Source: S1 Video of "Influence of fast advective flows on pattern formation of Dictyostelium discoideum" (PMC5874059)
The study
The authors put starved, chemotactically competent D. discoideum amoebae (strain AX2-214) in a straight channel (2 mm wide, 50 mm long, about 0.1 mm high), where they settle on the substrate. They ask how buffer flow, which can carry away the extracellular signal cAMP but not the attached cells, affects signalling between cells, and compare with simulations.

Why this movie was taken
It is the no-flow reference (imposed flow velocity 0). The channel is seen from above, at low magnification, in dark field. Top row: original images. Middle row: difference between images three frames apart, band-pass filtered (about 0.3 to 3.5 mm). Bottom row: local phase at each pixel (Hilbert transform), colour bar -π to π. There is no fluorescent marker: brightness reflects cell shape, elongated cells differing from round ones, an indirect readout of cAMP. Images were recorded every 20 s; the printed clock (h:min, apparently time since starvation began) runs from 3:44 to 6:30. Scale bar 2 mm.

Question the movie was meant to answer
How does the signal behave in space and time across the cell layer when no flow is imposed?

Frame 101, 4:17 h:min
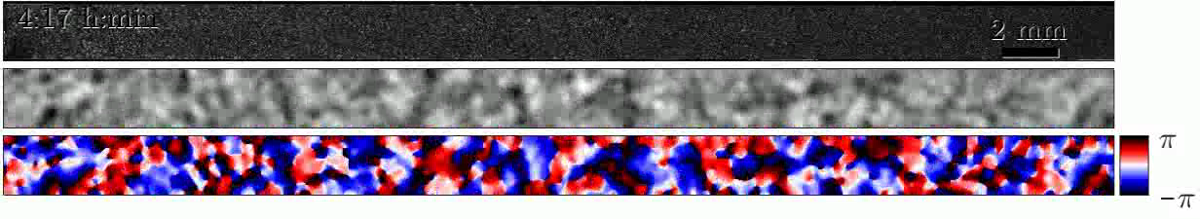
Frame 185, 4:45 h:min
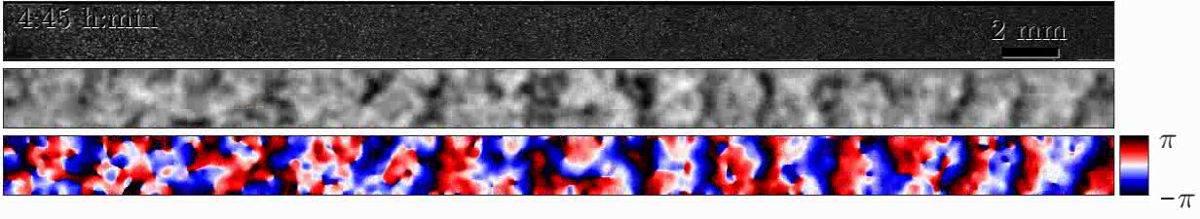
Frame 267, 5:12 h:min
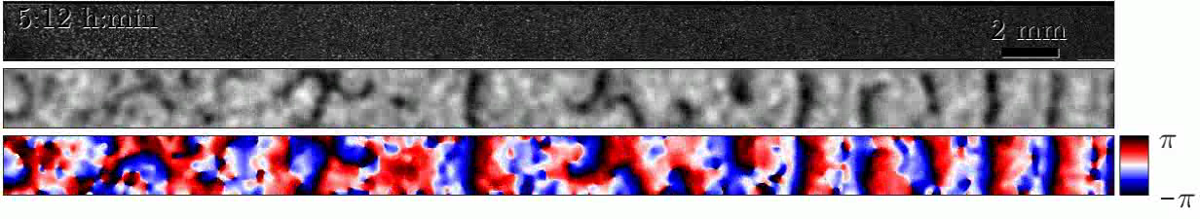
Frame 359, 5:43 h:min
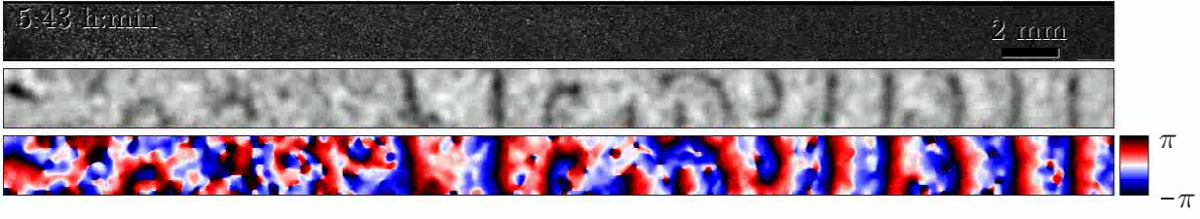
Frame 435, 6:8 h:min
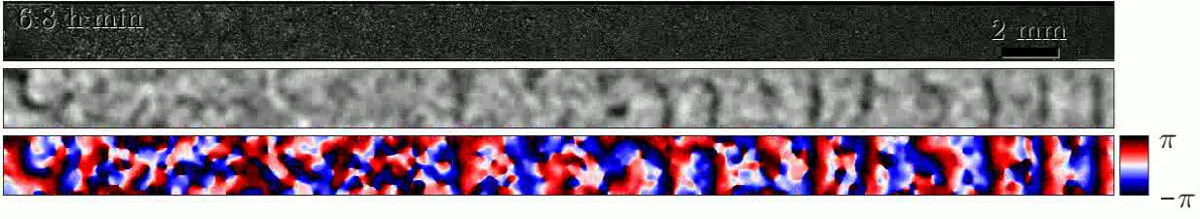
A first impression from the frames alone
The same roughly 14 mm site may emit waves from the first coherent activity until gathering. Seen: curved shape-change bands appear about 13-17 mm from the left end at 4:12. The kymograph, sampled at about 16 mm, changes from irregular flicker to regular full-width bands within one or two cycles near frames 95-120 (4:15-4:23), so this stretch becomes ordered about as early as the right half. Notes 5-6 place the first waves mainly at the right and understate this. Compact in-phase patches or small rings recur near 14 mm at about 4:50, 4:55 and 5:14. The notes put the start of the left-of-centre full-width fronts at about 14 mm at 5:12 and 5:43, and near 15 mm by 6:08. Inference: one small group of cells, or a wave trapped early, may have founded the dominant rightward train here. Waves leave in both directions, so this could be a true focal pacemaker rather than another spiral. The notes leave the origin of the first waves open.

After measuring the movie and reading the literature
A ring-emitting wave source among amoeba spirals
In one movie of starving amoebae signalling in still fluid, a spot 14 mm along the channel gave off a ring-like wave in six of six successive cycles with no resolved spiral tip nearby, but most of the neighbouring wave train traced to a second spot at the channel wall.

Starved Dictyostelium cells relay cAMP pulses as waves. A source can be a focus, which emits closed rings, or a spiral, whose free tip circulates. The paper describes this no-flow movie only as showing spirals. The first reader suspected a lasting focus about 14 mm along.

What does not hold comes first. The spot is not the main source of the nearby rightward train: of 21 traces back from 16 mm, 5 end at the 14 mm spot and 13 at a second point on the upper wall, 15.2 mm. The train dies near 19 mm against a spiral at 20.4 mm, with more tips beyond, so it did not supply the right half. The 4:12 arcs are marginal. From about frame 290 on average, waves already enter 14 mm from the left.

What does hold is narrower. The stretch at 15-16 mm becomes coherent third of 39 bins, at frame 94. From frame 105 to 300, 41 of 42 traces end between 13.9 and 15.4 mm, so the source region is fixed. In frames 214-308, six of six cycles show a spot or ring opening at 14.0-14.2 mm; two are clear isolated rings and four are partial or merge soon. Six of six cycle maps show no tip within 0.7 mm and zero winding, but only three of six lead in every direction. A tolerant scan ranks this spot first in the channel, 4 of 7 cycles, against at most 2 of 7 in 12 randomised copies; one of the four hides a tip pair under smoothing.

Before this, in frames 90-190, opposite-signed phase defects lay on the same spot. Whether they were rotating waves was not tested, and early pictures show no clear arms.

The best explanation is a local target centre for about six cycles (55%). The main rival is a tip pair too close to resolve (35%): the 174-192 cycle shows that smoothing can turn a pair into an apparent focus. Cause is untested. The site keeps the period of its neighbours and shows no density difference, so entrainment remains open.

None of three other movies showed such a centre, but all involve flow and the ring scan was not run on them. Target centres from dense or synchronised patches are known, and targets normally precede spirals. What is left as new is one site, in one movie, where phase defects came before rings.

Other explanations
1. A pair of opposite tips too close for the ~0.3 mm source filter sends out the rings (about 35%). For: tips were at this spot just before; the 192-210 map still has one + and one -; in 174-192 a pair seen at light smoothing disappears at heavier smoothing and then looks like a focus. Against: no pair in 6 of 6 maps from 210 to 315 at light smoothing; several rings begin as filled spots.
2. The tip at 12.8 mm drives everything (about 7% for frames 210-290). For: net winding +1 there in 77-95% of frames 160-280, 50% in 280-320, 92% in 320-360. Against: the two clear rings open isolated 1.2 mm away. After ~320 the waves come from the left of 14 mm, but the listed traces of frames 315-390 do not end at 12.8 mm; only the drawn paths at 325 and 355 do. A handover to this spiral is therefore not established.
3. Noise or filter artefact (about 3%). Surrogates reach 2 of 7 at most (only 12 run). As positive control, the spiral at 20.4 mm is recovered in 16 of 16 maps, frames 210-435, but missed at 195.
4. One founder group for the whole rightward train: contradicted by the wall point (in front of 14.5 mm along the top wall in 6 of 6 cycles, frames 210-315, but not before) and by the spirals at 20-27 mm.

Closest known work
Nearest: PMC6408547 (opened, passages), same group: simulations in which denser patches become stable target centres among relaying cells, citing an experiment with about 13 synchronised cells. Same: a fixed local target centre. Left as new: one experimental site, with opposite phase defects before the rings, beside established spirals. PMC10027319 (opened, passages): cAMP imaging with circular and spiral waves and phase singularities; argues against single pacemaker cells, allows clusters. PMC4643012 (opened, passages): targets precede spirals; oscillatory clusters emit targets. PMC2323234 (opened, passages): waves develop spiral cores that organise territories. PMC2699541 and PMC8601469: abstracts only. Older papers on circular waves and spirals were not found in the open collection and remain unchecked.

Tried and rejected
Width-averaged phase suggested a single source at 14.5-15 mm; two-dimensional maps split it into the 14.0 mm spot, the 15.2 mm wall point and nearby defects. The fixed-position focus scan gave 2 of 7 cycles, the tolerant scan 4 of 7. Local period did not mark the site as faster. Dark-field brightness showed no special patch and no mound there at the end. My earlier claim of a handover to the 12.8 mm spiral is withdrawn as not established. Not run: rotation test of the early defects, closed-ring scan of other movies, more surrogates.

